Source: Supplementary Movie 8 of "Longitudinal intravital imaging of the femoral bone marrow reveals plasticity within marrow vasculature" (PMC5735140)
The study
The authors develop a lens implant for repeated two-photon imaging deep in the femoral bone marrow of living mice, and use it to follow cells and blood vessels.

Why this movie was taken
It is an example of B-lineage cells in a flat bone, the calvarium (skull), filmed without the femoral implant for comparison with long bones. The mouse is CD19:tdRFP: B-lineage cells express the red fluorescent protein tdRFP from the late pro-B stage on. Left: tdRFP+ cells in green; blood vessels, labelled by intravenously injected Qdots, in red; bone/collagen, detected by second harmonic generation, in blue. Overlapping signals give mixed colours. Right: the same cells as digitally reconstructed surfaces with their tracks, in cyan and yellow. The available description of this colour code is cut off; in related movies of this paper cells are split by volume at 500 µm³, with cyan for the smaller ones. The clock runs from 0:00 to 29:30 (min:s); the methods give one z-stack every 30 s. The scale bar length is not given in the available text.

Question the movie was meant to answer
How do individual B-lineage cells behave over time in calvarial bone marrow?

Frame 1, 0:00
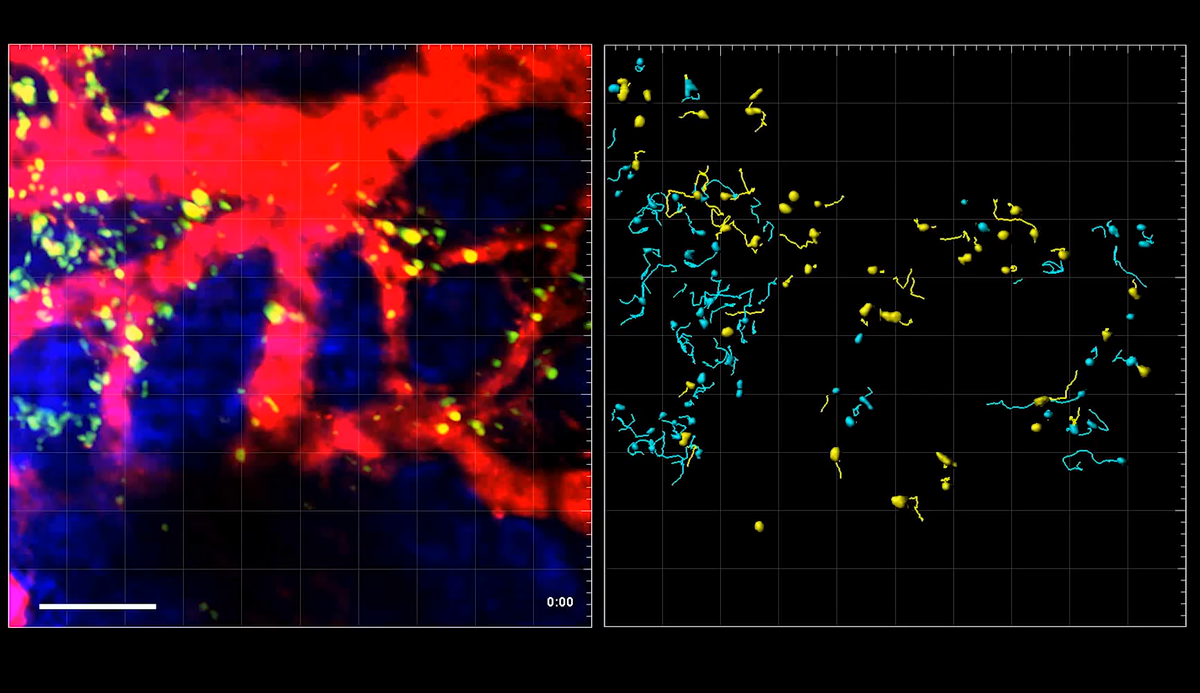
The skull's marrow is a B-cell nursery threaded with blood vessels. In mouse marrow generally, wide, thin-walled sinusoids drain into larger veins. B-cell precursors develop among stromal cells that supply CXCL12 and IL-7, and maturing cells leave through the sinusoid walls. Because tdRFP comes on at the late pro-B stage and should stay on, it probably marks a mixture here: late pro-B and pre-B cells, immature and recirculating B cells, and some plasma cells. The movie asks which of these cells wander, which stay put and which travel in blood.

At the start, Qdots fill a broad trunk joined to narrower branches that loop around collagen-rich bone, so the vessels are perfused. B-lineage cells are unevenly spread. They crowd into pockets beside and below the trunk, while others lie singly along branches, suggesting local niches. Rounded and elongated cells sit side by side, and elongation hints at crawling. Cells overlapping vessels could be inside, against the wall, or merely above or below it. A few thin streaks over the lumen may be cells carried by flow during the scan.

The tracks are already drawn at time zero, so they probably preview the whole recording: many are winding, a few straighter, and some cells have almost none. Motility itself must be judged from later frames.

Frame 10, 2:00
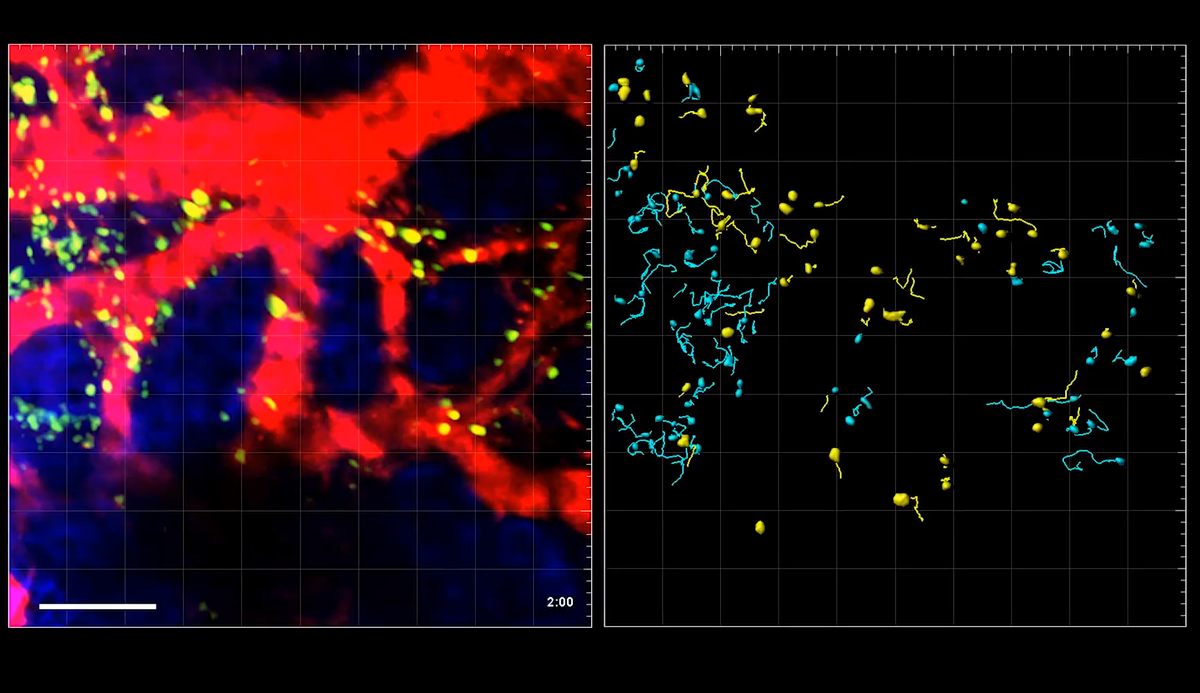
B-lineage cells already show different kinds of mobility while the vessels stay open and unchanged. Many large cells beside the trunk and branches barely leave their spots, which suggests retention, probably by adhesion to stroma or vessel wall. In the pockets and around the leftmost branching point, smaller cells shift by up to roughly a cell width and change their spacing. That pace fits slow amoeboid crawling, in which actin flow pushes the front and myosin contraction brings up the rear.

Other cells are probably carried by blood. In the narrow descending vessel to the right of the central branch, a few small cells lie in line at 0:00 and again at 1:00, and none remain at 2:00. Inside the wide central branch, an elongated cell is present at 1:30 but gone from that spot by 2:00; brief contact with the wall is also possible. Another elongated cell lower in the same branch stays throughout, so elongation here does not by itself mean flow or crawling. It may be attached to the wall or lie just outside it. The tracks stay fixed as cells move, supporting the idea that they preview the full recording.

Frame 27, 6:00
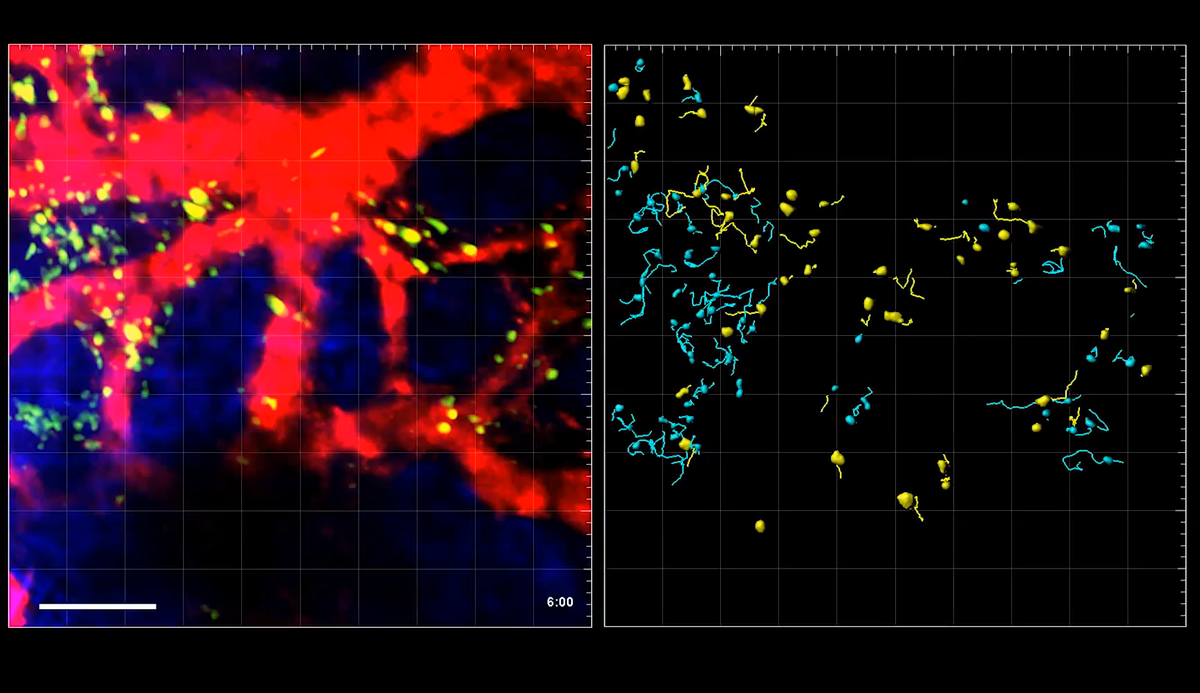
Blood is carrying B-lineage cells through the central branch in a brief wave, while most cells outside the vessels keep to their neighbourhoods. One or two extra cells appear inside that branch from 2:30, several fill its length by 4:30 to 5:00, one of them drawn out along the vessel axis, and nearly all are gone by 6:00. Crawling out through the wall would probably take longer, so flow is the better explanation. The number seen at once could reflect more cells arriving, slower flow, or one cell caught at several depths. Small elongated cells also come and go in the trunk.

By contrast, the large cell high in this branch and the one at its base persist, which supports attachment to the wall or a position just outside. In the pockets, small cells continue shifting locally. The passing cells have no matching surfaces in the reconstruction, so its tracks mainly describe slow or retained cells and under-represent circulating ones.

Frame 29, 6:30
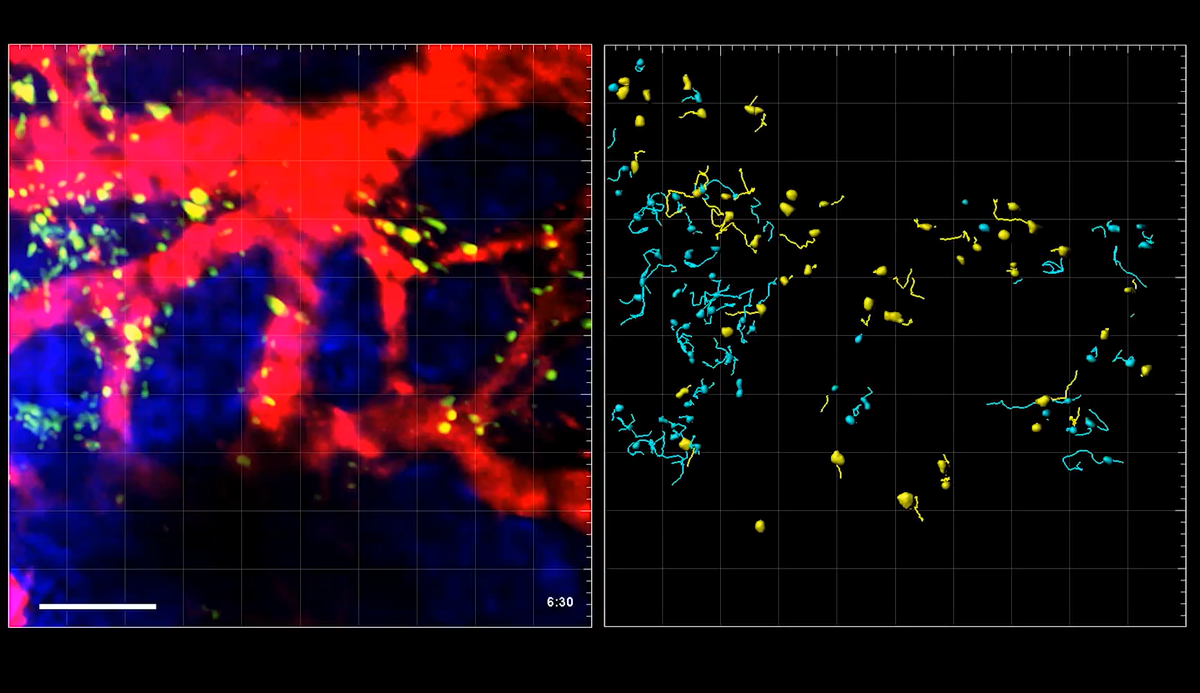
Blood seems to keep bringing B-lineage cells through after the wave, but now only one or two at a time. Within 30 s, a compact cell and a fainter one above it appear in the lower half of the central branch, close to one edge of the lumen. A faint cell also appears inside the left descending branch, while the thin streak seen over the trunk at 6:00 is gone. None of these newcomers was next to the vessel a frame earlier, so arrival by flow fits better than crawling in. The compact outline suggests slow movement or a brief pause at the wall, since fast cells would probably smear during the scan; only later frames can show whether it stays.

The large cell high in the central branch and those at its base hold their places, as expected for retained cells. In the marrow pockets, cells shift by less than about a cell width, so any crawling is slow over this interval.

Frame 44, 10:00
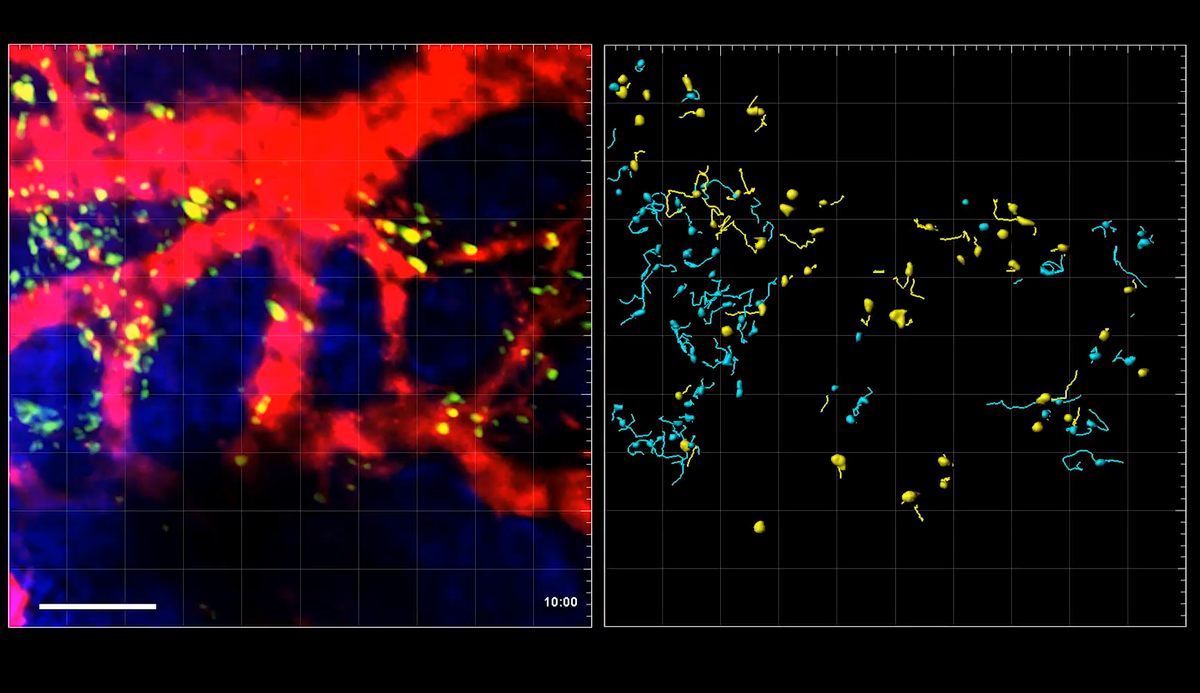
Blood keeps carrying B-lineage cells through, and one newcomer seems to arrest at the vessel wall. Around 7:00 to 8:00, short elongated cells appear over the trunk lumen and then vanish. At 8:00, a row of small cells spans the lower central branch, either several cells in file or one slow cell caught at successive depths. By 8:30 the row is gone, except for a bright body at its lower end. That spot was empty at 7:30, and the body holds it through 10:00, touching a resident cell that has kept its place since 0:00, so the two look like one elongated cell.

Arrival together with the row suggests that this cell came by blood and stuck, perhaps by integrin adhesion in slow flow, although a cell entering focus just outside the wall would look similar. In mouse marrow generally, immature B cells are held for a time inside sinusoids before they leave (PMC4537204). Others do not stay: a cell seen high in the branch at 9:00 has left by 10:00, and the compact cell of 6:30 was gone by 7:00. The large cell higher up stays anchored, while its paler companion slides slowly toward the opposite edge, as crawling would produce. In the marrow pockets, small cells rearrange locally without leaving as a group.

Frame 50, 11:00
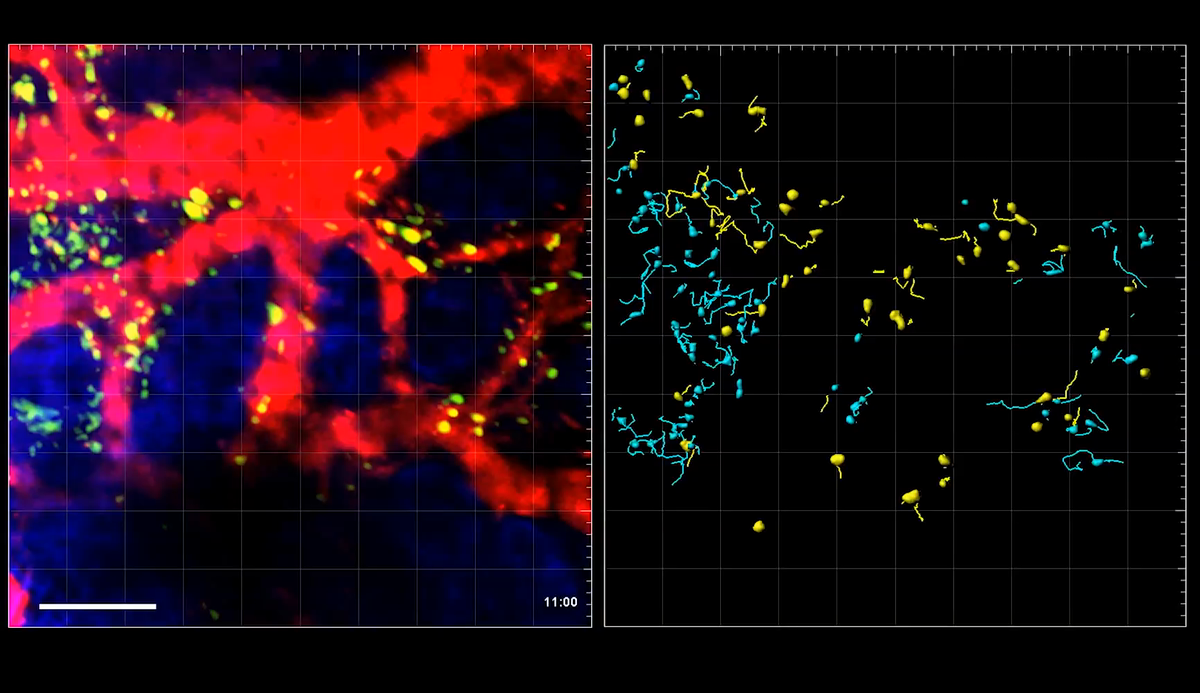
Blood keeps delivering B-lineage cells in ones and twos, while the pair at the branch base holds. At 10:30 two bright, touching cells sit in the lower central branch, just above the retained cells at its base. By 11:00 they are gone, while a small elongated cell lies higher in the lumen and a few short, slanted ones appear at the edge of the trunk where the right-hand branch leaves it. The touching pair may be two cells travelling together or one slow cell caught at two depths. Flow explains these changes within 30 s better than crossing the wall.

The cell that arrived at 8:00 and the older resident it touches both keep their spots to 11:00 as others come and go beside them. This strengthens the case for firm adhesion or a position outside the wall, without separating them. The large cell higher up stays anchored, though its outline becomes more wedge-shaped, so it may be reshaping without travelling. In the pockets, cells make only small local shifts.

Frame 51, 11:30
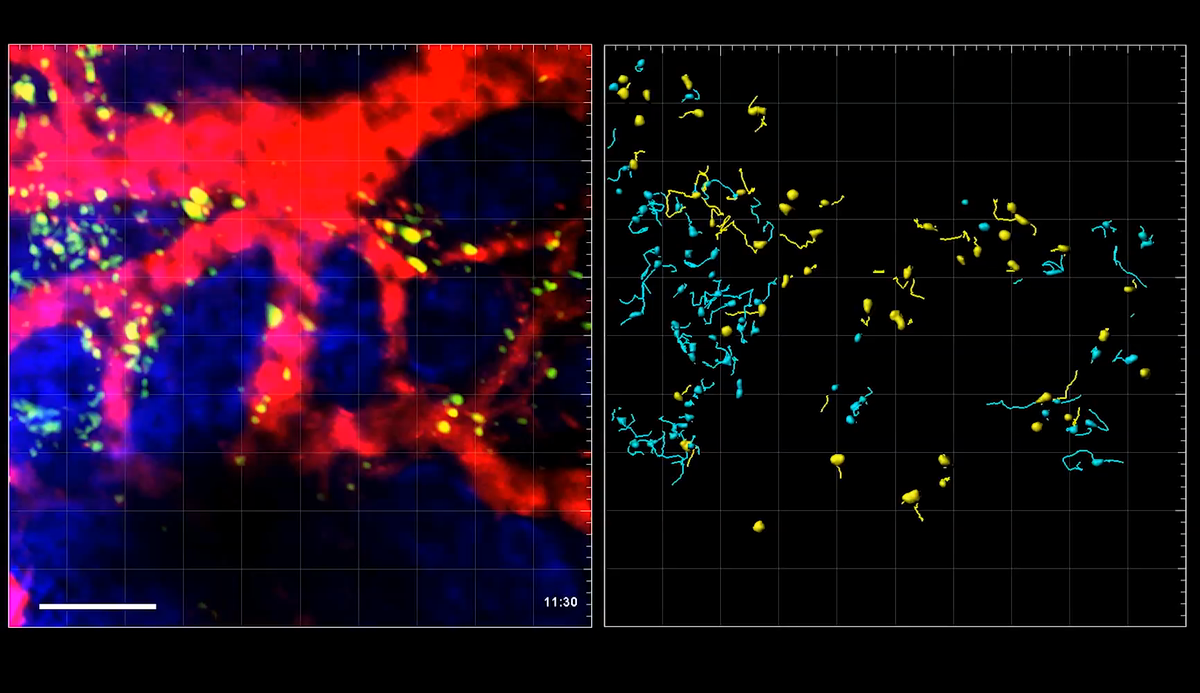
Blood flow clears some B-lineage cells while another may be moving much more slowly along the central branch. The slanted cells at the trunk edge, where the right-hand branch leaves it, are gone within 30 s, so they were probably in transit. Inside the central branch, the small elongated cell of 11:00 is replaced by a brighter, more compact one about two cell lengths closer to the base. If this is the same cell, it is too slow to be moving freely with the blood and may be rolling or crawling along the wall. A new arrival would look the same.

At the base, the cell that arrived at 8:00 and the resident it touches now stand out as two rounded bodies, with their neighbour still below. All three keep their spots, so the arrested cell has become one of a small group held here. The large cell higher up and the one on the opposite edge hold their places, and the marrow pockets keep nearly the same arrangement, as expected for retained or slowly crawling cells.

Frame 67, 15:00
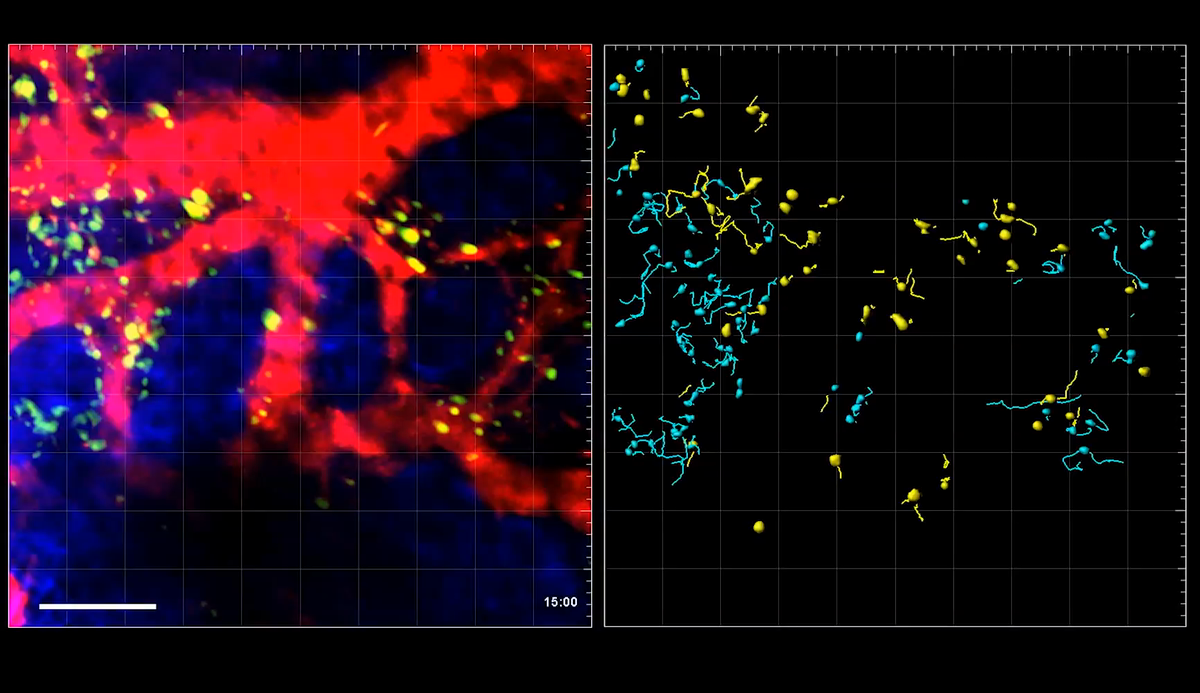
A small group of B-lineage cells stays held at the branch base while blood brings others through singly or a few at a time. Short streaks recur over the trunk and its upper right arm, mostly slanted along that arm as expected for cells moving with flow. In the lower central branch, a cell at 12:00 lies about two cell widths closer to the base than the compact cell of 11:30, so slow rolling remains possible. Other small cells are scattered around it, however, and identity is uncertain. Two line up near one edge at 12:30, and a bright elongated cell at 13:30 is gone by 14:00.

At the base, three bodies keep nearly the same spots from 11:30 to 15:00: the long-term resident, the cell that arrived at 8:00 and the neighbour below. A visitor merges with them at 13:30, making a brighter cluster for one view, and the resident dims and rounds without moving. Continued adhesion or a position just outside the wall explains this better than repeated exchange. The large cell higher up still holds, inching down the branch by much less than its own width. In the pockets, small cells change shape and spacing but stay local, fitting slow crawling within a niche.

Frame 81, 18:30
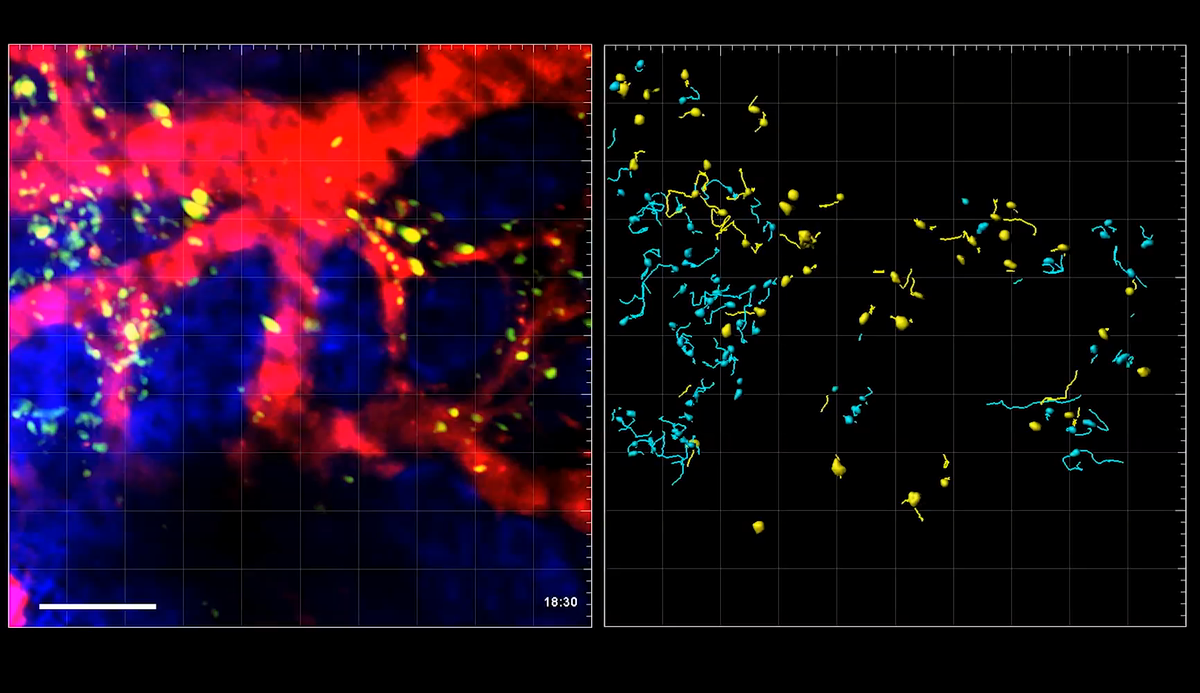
Blood again sends a file of B-lineage cells through the narrow descending vessel to the right of the central branch, which had been almost free of them since 1:00. At 16:30 a few small cells sit at its mouth and are gone by 17:00. By 18:30 a file of small bodies lines the vessel, where almost none lay at 18:00. They could be several cells squeezed into single file or fewer slow cells caught at successive depths.

At the trunk edge beside this mouth, an elongated cell settles at 16:30 and keeps its spot through 18:30. A large cell lay farther along the trunk at 15:30 and another body nearby at 16:00; either could be the same cell moving up to this place. It is a good candidate for arrest from flow, although it could lie just outside the wall. The central branch keeps receiving brief visitors: small cells at 15:30, a stretched one near its mouth at 17:00 and an elongated pair lower down at 18:00, each gone in the next view. Its three base cells keep their spots but dim, and the large cell above them becomes oblique without leaving. In the pockets, cells keep shuffling locally.

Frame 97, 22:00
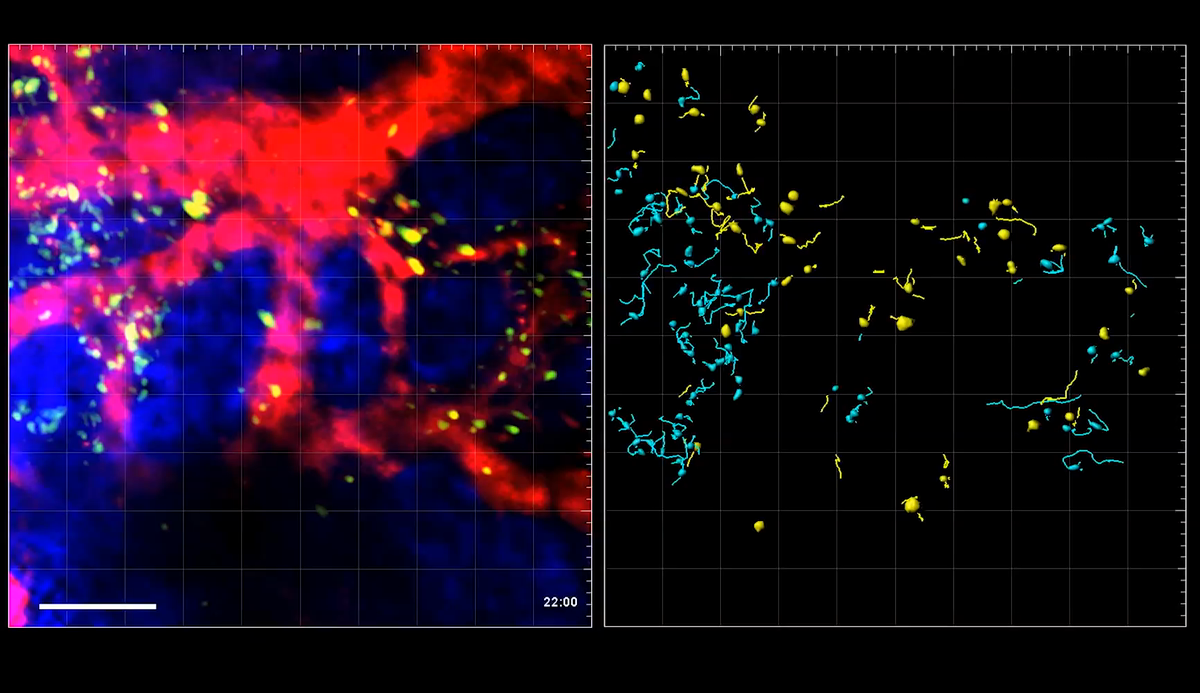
Blood carries the file of B-lineage cells out of the narrow descending vessel as quickly as it brought them: most are gone by 19:00, and a smaller group passes at 19:30. A lasting plug is therefore ruled out. Flow then delivers several short, slanted cells over the trunk at 20:30 and fewer afterward.

At the central branch base, elongated visitors at 19:30 clear. From 21:00 to 22:00 a bright compact cell keeps one spot just above two residents, while the oldest resident is no longer seen separately. It may be another arrest from flow, or the old resident brightening and shifting by less than a cell width. The elongated cell at the mouth of the narrow branch has now held since 16:30, and the large cell high in the central branch still holds.

Outside these vessels, a small tracked cell creeps along the lower vessel, about two to three cell widths between 19:00 and 22:30, a pace that fits amoeboid crawling. Pocket cells reshape and shift only locally. Qdot signal has fallen gradually throughout the field since the start, by over a third in the lower right vessel, while the bone's collagen signal has risen. Tracer loss or a focal shift explains this better than a local loss of perfusion.

